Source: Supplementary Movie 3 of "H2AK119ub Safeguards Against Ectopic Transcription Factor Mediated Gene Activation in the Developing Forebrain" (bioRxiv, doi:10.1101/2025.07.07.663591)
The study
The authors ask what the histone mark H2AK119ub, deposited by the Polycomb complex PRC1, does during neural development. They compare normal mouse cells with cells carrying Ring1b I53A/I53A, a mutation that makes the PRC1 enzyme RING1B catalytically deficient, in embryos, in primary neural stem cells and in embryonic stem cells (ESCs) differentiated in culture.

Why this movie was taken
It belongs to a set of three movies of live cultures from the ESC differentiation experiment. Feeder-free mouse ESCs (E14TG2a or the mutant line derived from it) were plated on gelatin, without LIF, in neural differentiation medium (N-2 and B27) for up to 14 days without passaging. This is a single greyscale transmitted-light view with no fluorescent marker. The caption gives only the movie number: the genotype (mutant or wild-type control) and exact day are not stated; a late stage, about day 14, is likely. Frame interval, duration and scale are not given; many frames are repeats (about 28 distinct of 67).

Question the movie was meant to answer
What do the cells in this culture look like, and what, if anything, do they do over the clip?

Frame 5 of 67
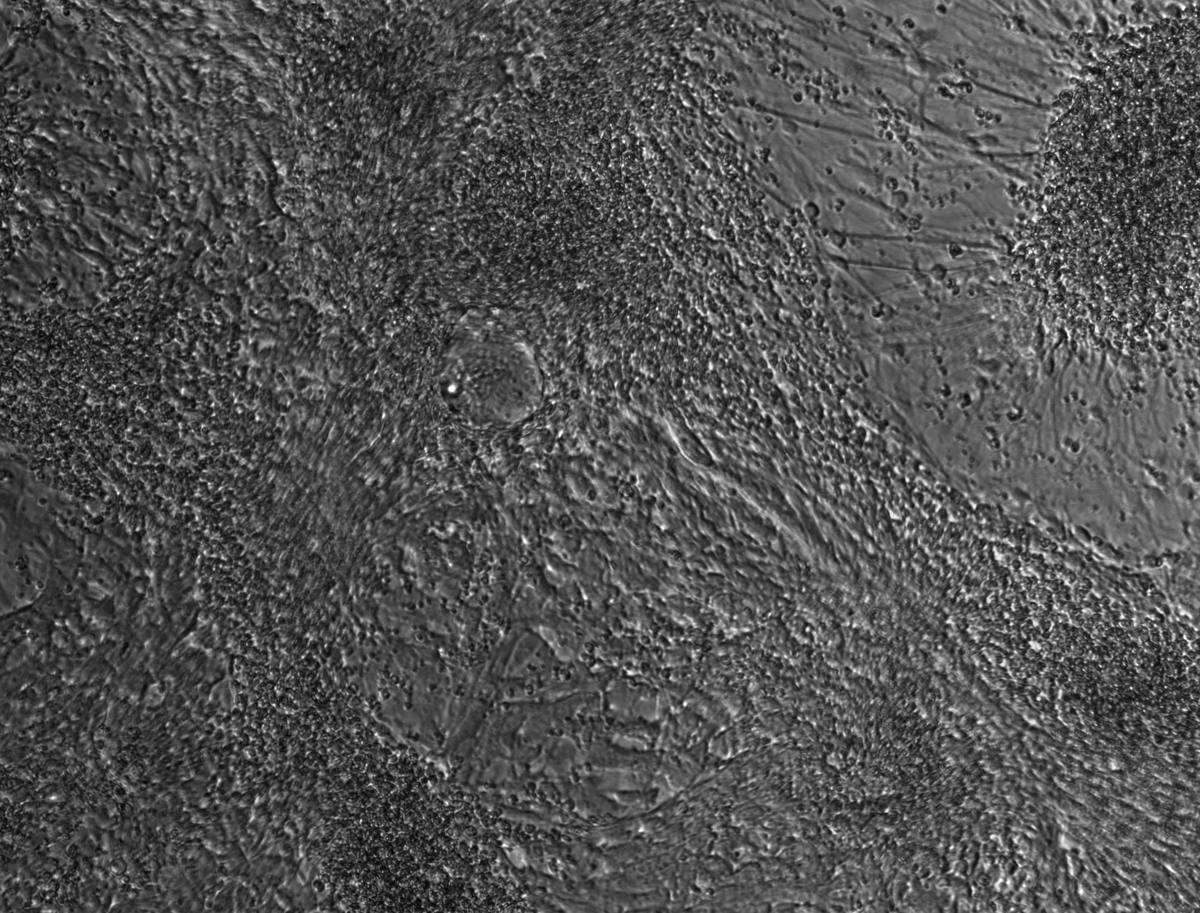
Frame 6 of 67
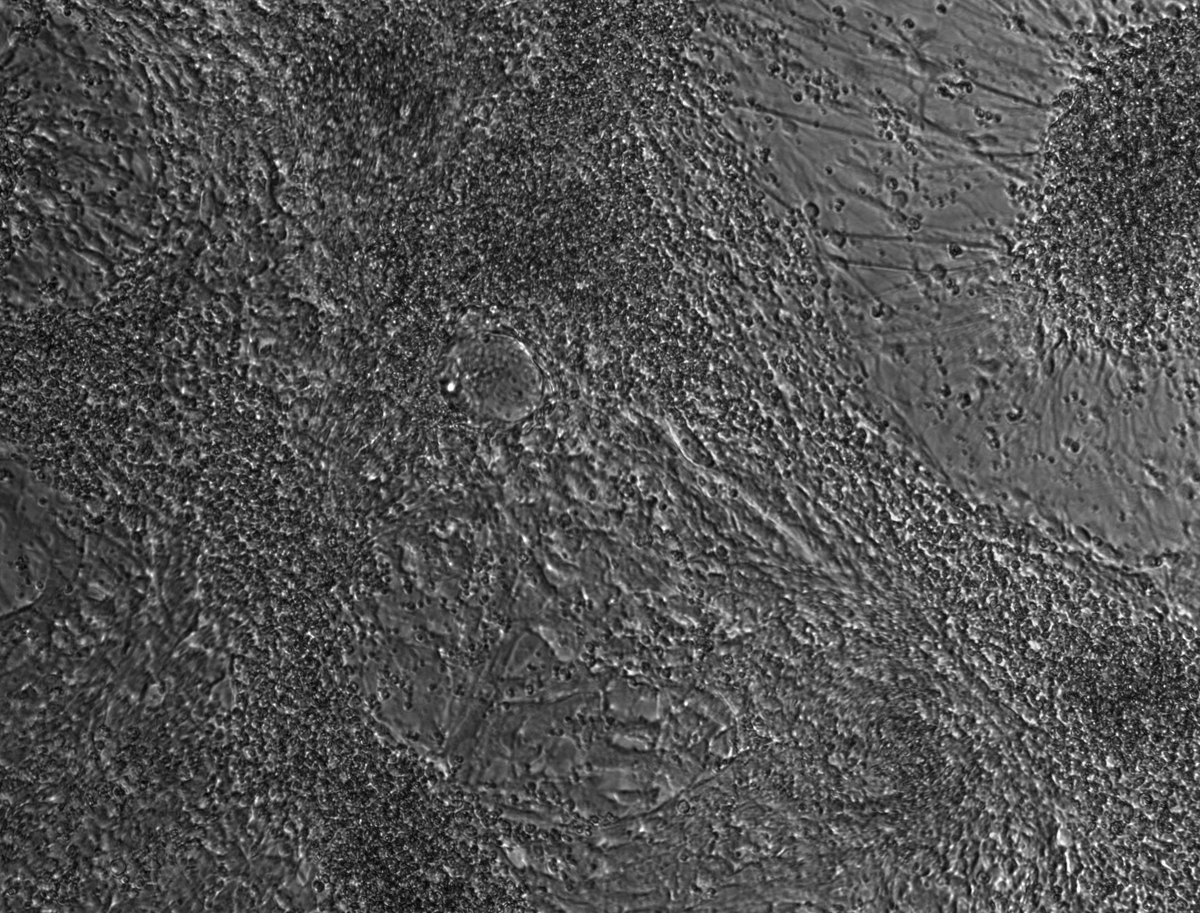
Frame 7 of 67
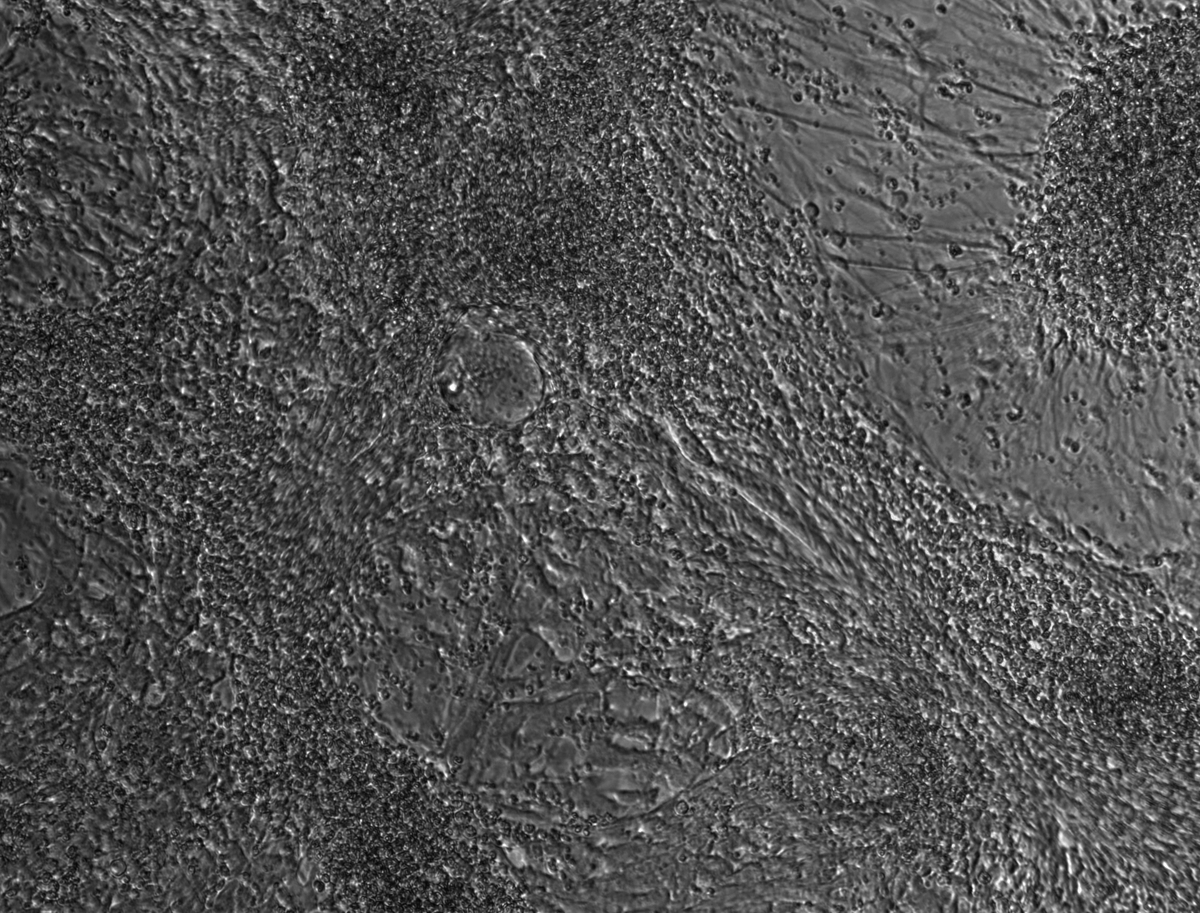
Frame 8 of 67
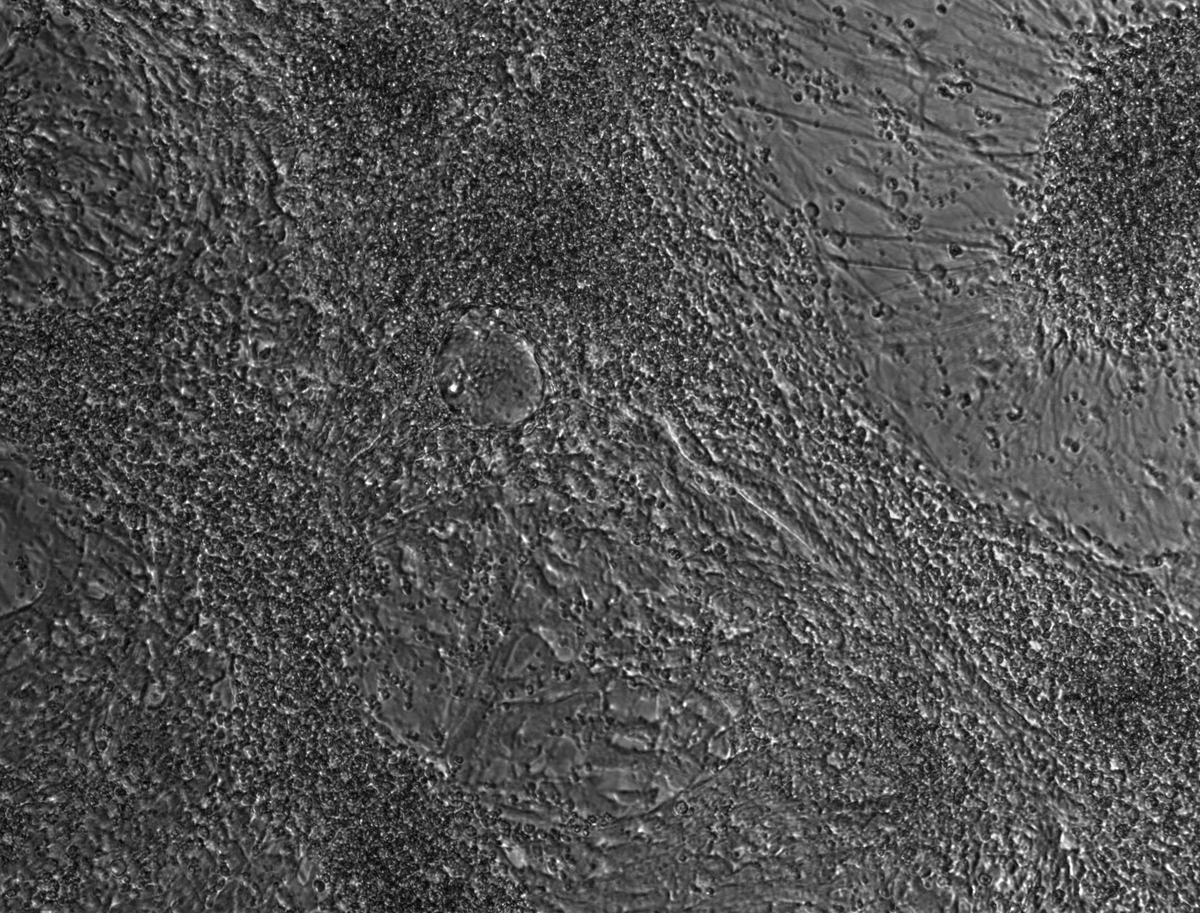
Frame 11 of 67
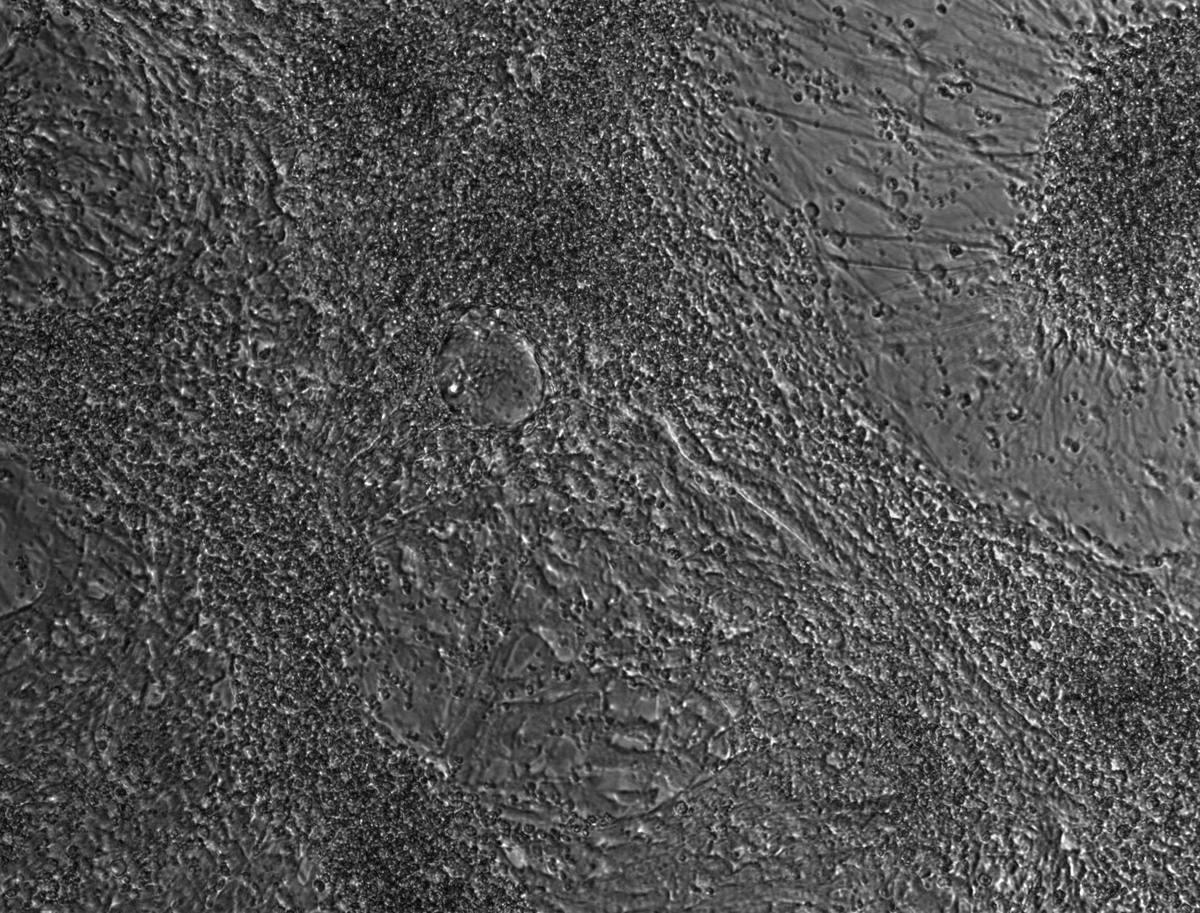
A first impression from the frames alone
Each beat has the same spatial order, with the lower right peaking and relaxing last. Seen: the far left streaks most at the earliest captured onset (frame 25) and is already recovering at frames 6, 13 and 19, while the lower-right cells reach their farthest point at frames 13 and 27 and are still recoiling at 7, 14 and 28. Inferred: a fixed activation path could produce this, but so could regional differences in stiffness, or passive tissue dragged late. The lag is a large share of the movement phase, which seems long for fast cardiac conduction over one microscope field and suggests either slow, weakly coupled conduction or mechanical delay. The missing scale and frame interval prevent a velocity.

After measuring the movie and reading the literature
Beating patch moves in a fixed, uneven order
In all nine beats analysed, the far-left tissue of this heart-like culture moves and recovers first and the right-hand stream recovers last; tissue that starts shortening later also stays short for longer, so the late recovery is about half late start and about half longer contraction, with the cause untested.

What cannot be tested comes first. There is no calcium or voltage signal, no frame interval or scale, and no labelled wild-type movie, so the cause of the order, its speed and any link to the mutation stay open.

The clip shows a beating, cardiomyocyte-like sheet. A contraction lasts only about one to two and a half frames at half height, so each beat is badly sampled. The nine usable beats fall at different phases of the frame grid, and interleaving them gives one waveform with a residual of about 3%. Two inserted copies, frames 54 and 55, were removed.

The order is real. The far left is first in 9/9 beats and the lower left second in 9/9 (W 0.90). Timing maps from odd and even beats agree almost perfectly (rho 0.99). One detail needs correcting: the centre-right end of the stream is last in 6/9 beats and the lower-right corner in 3/9. The absence of a trend with image row excludes camera readout.

What makes the right-hand tissue late? Displacement alone suggested a near-common start and different durations, since left and right halves reach half-rise together. A direct test on local shortening went partly against that. Over 134 blocks, shortening onset is itself spread by 0.66 frame, against 1.31 frames for recovery; blocks that start late recover late (rho 0.87), and both trend from left to right (rho 0.55 and 0.59). Yet delay alone would give a slope of one, and the slope is 1.78: later tissue also stays short for longer. It is not a smooth sweep either, because a mid-field focus starts with the far left and the centre-right starts before the left-centre columns. A stretched band beside the mound and tissue that changes direction within a beat point to neighbours pulling on each other. I therefore favour a mixture: patchy, staggered activation, lengthened by mechanics or regional contraction properties (0.6). The reader's two options are both still alive; the argument that the lag is too long for cardiac conduction cannot be made without a time scale.

Both other movies have fixed patterns (3 beats each). In Movie 2, two adjoining domains contract about 4 frames apart in 3/3 beats, a much clearer delay.

The paper reports the beating in mutant cultures; none of Figs 3-5 or S3-S5 plots contraction. The nearest paper opened, PMC9299844, already shows fixed, locally different contraction on rigid plastic in human cells. What is left is a new case of a known kind. Movie 2's sequential domains deserve the follow-up more.

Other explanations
1. Conduction delay alone (about 0.2). For: onset-fall rho 0.87, onset trend with x 0.55, far left before both late right foci in 9/9 jackknife runs. Against: slope 1.78 rather than 1, fall spread twice the onset spread, mid-field focus as early as far left, centre-right (-0.16) earlier than the left-centre columns (-0.08). Speed cannot be computed; published pure mouse stem-cell cardiomyocyte strands conduct at 5.5±1.5 cm/s, so some lag would be ordinary.
2. Mechanics or duration alone, with simultaneous activation (about 0.15; lowered from my first estimate). For: displacement half-rise nearly common to six of eight regions, stretched bands. Against: reproducible shortening-onset spread of 0.66 frame.
3. Passive late tissue dragged by one active zone (about 0.04). Against: nine sampled shortening foci, 1.5-3.6% each.
4. Rolling shutter, duplicated frames, drift (about 0.01): excluded as in the details.
Movie 2 shows what a clear late domain looks like: its lower part starts 4 frames late in 3/3 beats, far beyond the spread in Movie 3.

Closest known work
NEAREST: PMC9299844 (opened by keyword). Human stem-cell cardiomyocyte layers on rigid plastic or glass start contraction together, then follow locally different profiles and durations that repeat from beat to beat, despite uniform action potentials. Same: rigid plastic, fixed pattern, regional duration. Different: human, purified, electrical data; it does not supply the reproducible onset stagger linked to longer duration measured here.
PMC7511828 (opened by keyword): excitation crosses the sheet one way, contraction starts at multiple sites, relaxation has its own order, passive stretch suggested. Different: human sheets on electrodes.
PMC4585316 (opened by keyword): mouse stem-cell cardiomyocyte strands conduct at 5.5±1.5 cm/s, heterogeneously; no movement measured.
PMC12363927 (opened by keyword): RNF2 hypomorphs and ectopic mesenchyme in human neural differentiation; keyword search found no beating.
LEFT AS NEW: only the description of this order in a mixed neural culture said to be Polycomb mutant.

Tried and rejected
My own first reading, that the lag is mostly mechanical with near-common onset, was narrowed: shortening onset is staggered by 0.66 frame and predicts half-fall (rho 0.87). Smooth left-to-right wave: not supported (early mid-field and centre-right foci). Delay alone: slope 1.78, not 1. Lower-right corner as sole last place: only 3/9 beats. Random order: W 0.90. Rolling shutter: no trend with y. Duplicate frames 54/55: dropped, order unchanged in other beats. Conduction velocity: impossible without interval and scale. A check failed on a library function and was rewritten as a check.

